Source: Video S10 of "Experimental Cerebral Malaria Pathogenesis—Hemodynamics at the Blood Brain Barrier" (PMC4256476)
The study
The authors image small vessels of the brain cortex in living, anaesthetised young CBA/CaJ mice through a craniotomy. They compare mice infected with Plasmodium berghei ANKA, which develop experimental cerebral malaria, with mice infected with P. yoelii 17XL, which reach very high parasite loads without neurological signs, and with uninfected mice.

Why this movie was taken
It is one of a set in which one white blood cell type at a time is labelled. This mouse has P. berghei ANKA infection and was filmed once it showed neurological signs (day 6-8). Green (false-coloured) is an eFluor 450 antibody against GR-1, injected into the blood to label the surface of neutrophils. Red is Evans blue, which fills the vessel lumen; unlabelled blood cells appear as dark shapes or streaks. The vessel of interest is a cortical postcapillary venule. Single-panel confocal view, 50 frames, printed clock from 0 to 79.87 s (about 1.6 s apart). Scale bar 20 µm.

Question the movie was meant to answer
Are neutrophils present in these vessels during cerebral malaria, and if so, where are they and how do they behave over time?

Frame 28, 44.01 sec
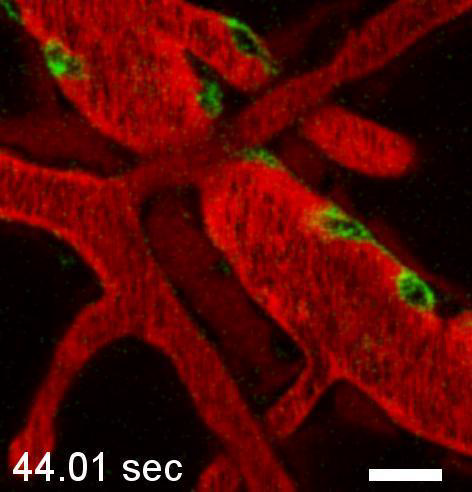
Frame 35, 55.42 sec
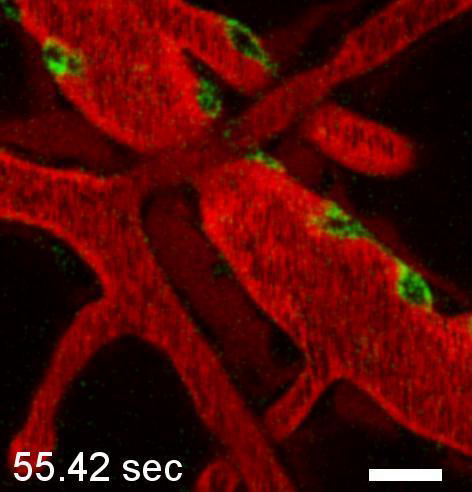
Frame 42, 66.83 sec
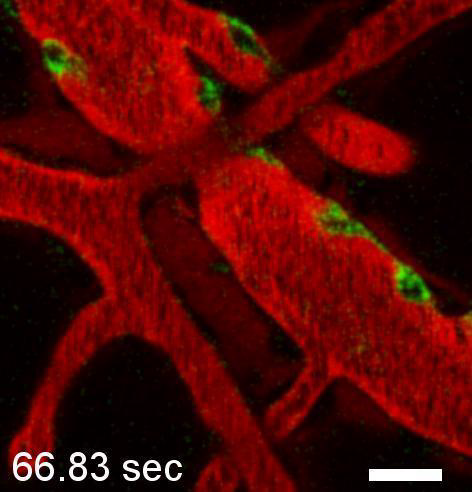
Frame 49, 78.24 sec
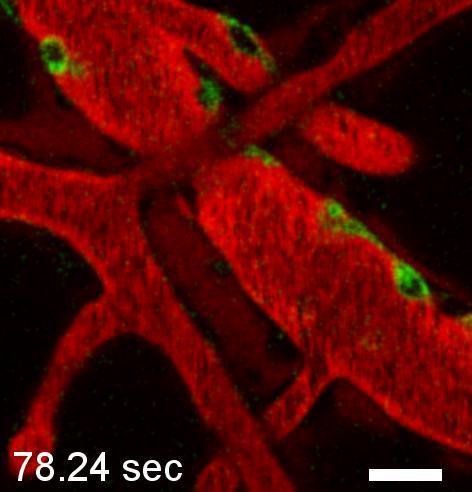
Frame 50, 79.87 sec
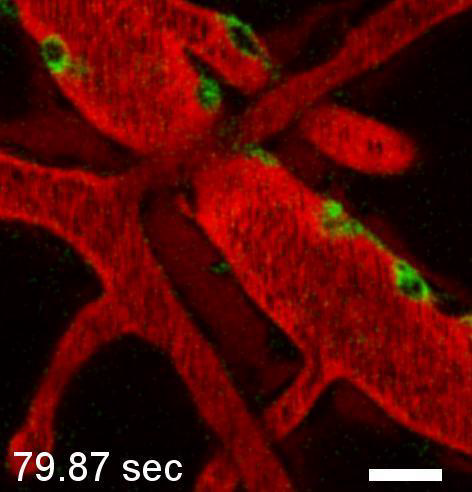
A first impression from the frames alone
A small bright label-rich knob appears at the wall as the elongated cell stops, then stays fixed while the body thins around it. Seen: from about frame 24 a compact knob, sometimes ring-like, lies against the wall at the cell's front. It keeps almost the same place to frame 50, while the body that was a broad ring around a dark interior becomes a thinner triangle. The advance stops at about the same time. Known: leukocytes stop crawling and form a local wall-anchored protrusion before crossing endothelium. Inference: the knob may be a stable anchor or an early probing or diapedesis site, or the cell may hold or engulf a small unlabelled particle. Exit into tissue is not seen, and a focus change across a folded membrane could give a similar outline.

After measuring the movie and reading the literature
Bright knob parks in a vessel-wall dent
In one white blood cell in a mouse with cerebral malaria, a bright lump of surface label moves into a shallow dent in the vessel wall as the cell stops, but the movie does not show it anchoring to or crossing the wall, and the lump's brightness and stillness are matched by other cells nearby.

What this movie cannot test comes first: one optical plane, 80 s and no junction label mean that anchoring, probing and crossing are all untested. The claim concerns one of six GR-1 cells measured in one movie.

A GR-1-labelled cell crawls along a cortical venule wall at about 5 um/min and stops. The first reader saw a bright knob appear near frame 24 and stay while the body thinned.

The knob is real and keeps its place along the wall within 1.6 px through frames 24-50. It is not new at frame 24: an equally bright patch is present from frame 1, and it or a successor patch reaches the wall by frames 19-21, about 10 s before the halt. Nor is its stillness special. Without drift correction it moved 5.5 px over frames 24-50, and the brightest patches of four of the five other cells moved less. The left cell has a higher label contrast. The ring shape is not robust.

Body thinning is weak. The cell loses 13% of its area; two of five other cells lose 21-24% and three lose 2-5%. Focus is shifting: the oval vessel section shrinks by 24% and partly recovers, and another cell turns from cap to ring. The knob outlasts that cycle, which argues against focus as the only cause.

The wall measurement is the informative one. At three edge thresholds the dyed lumen bulges outward by about 5 px (1.4 um) in frames 1-3 just where the knob later sits. The knob's final outer edge matches the lumen edge of frames 7-22 at half height. Against this, compared with frames 1-3 it lies 0 to 3 px further out depending on threshold, and wall drift of 0.5-2 px does not cover the largest value. Faint green is already in the bulge in frames 1-3, so the cell may have helped to make it.

A wall-parked front knob was seen in none of three other movies opened; S6 shows a bright lobe at the trailing side of a T cell, and there is no second GR-1 movie of this infection.

The source paper counts these cells, calls them arrested and says they do not extravasate; Figures 2, 3 and 8 do not show the knob as an event. The nearest opened paper shows lymphocytes halting with brightening at an exit site, followed by crossing.

My inference is a label-rich front lobe settling in a wall recess (about 50%), a focus effect (about 32%), or early diapedesis (about 12%). This is an ordinary single instance, of low interest without z-stacks.

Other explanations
(1) Focus change across folded membrane accounts for most of it: about 32%. FOR: right-hand oval section loses 24% of area by frame 36 then partly recovers; left cell turns from cap to ring; small cell's summed green falls 45%; other cells' patches are equally still. AGAINST: the knob persists through both the shrinkage and the recovery of the oval.
(2) Early diapedesis or probing protrusion: about 12%. FOR: front location, halt, outward move, round dye-poor shape on the wall line, 70%-threshold edge 3 px further out. AGAINST: at 50% it does not exceed the lumen outline of frames 7-22; no exit; paper reports no GR-1+ extravasation.
(3) Uropod-like or nuclear-lobe rearrangement as in the S6 T cell: about 5%. AGAINST: here the lobe is at the front.
(4) Held or engulfed particle: about 1%; no robust ring.

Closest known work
Nearest opened: PMC6581778 (passages): lymphocytes crawl, halt, and actin brightens at the leading edge engaging an exit site; pockets described. Same order of halt and local brightening; differs in reporter (actin, not surface antibody), cell type, lymph-node venules, and crossing is seen.
PMC8437435 (passages): endothelial junctional protrusions trap crawling neutrophils; 3D culture, crossing seen.
PMC11196655 (passages): 3D intravital diapedesis with labelled junctions, the method needed.
PMC4102563 (passages): 2-photon in experimental cerebral malaria; stationary Ly6G+ cells not seen, monocytes did not extravasate.
PMC10431918, PMC10503216, PMC8230032: listing openings only, not opened.
Left as new: only a single, unexplained instance in a GR-1+ cell in a cerebral-malaria venule.

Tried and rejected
Drift as the whole cause: rejected along the wall, but it explains part of the outward move. Stillness or brightness as signs of a special site: rejected, 4 of 5 other cells' patches moved less and one has higher contrast. Ring: not robust. Special body thinning: rejected, 2 of 5 other cells shrink more. Late red-edge thresholds at the knob: unreliable because the cell displaces dye, so earlier edges were used. Follower also brightens at its front apex, so a bright front is not unique.

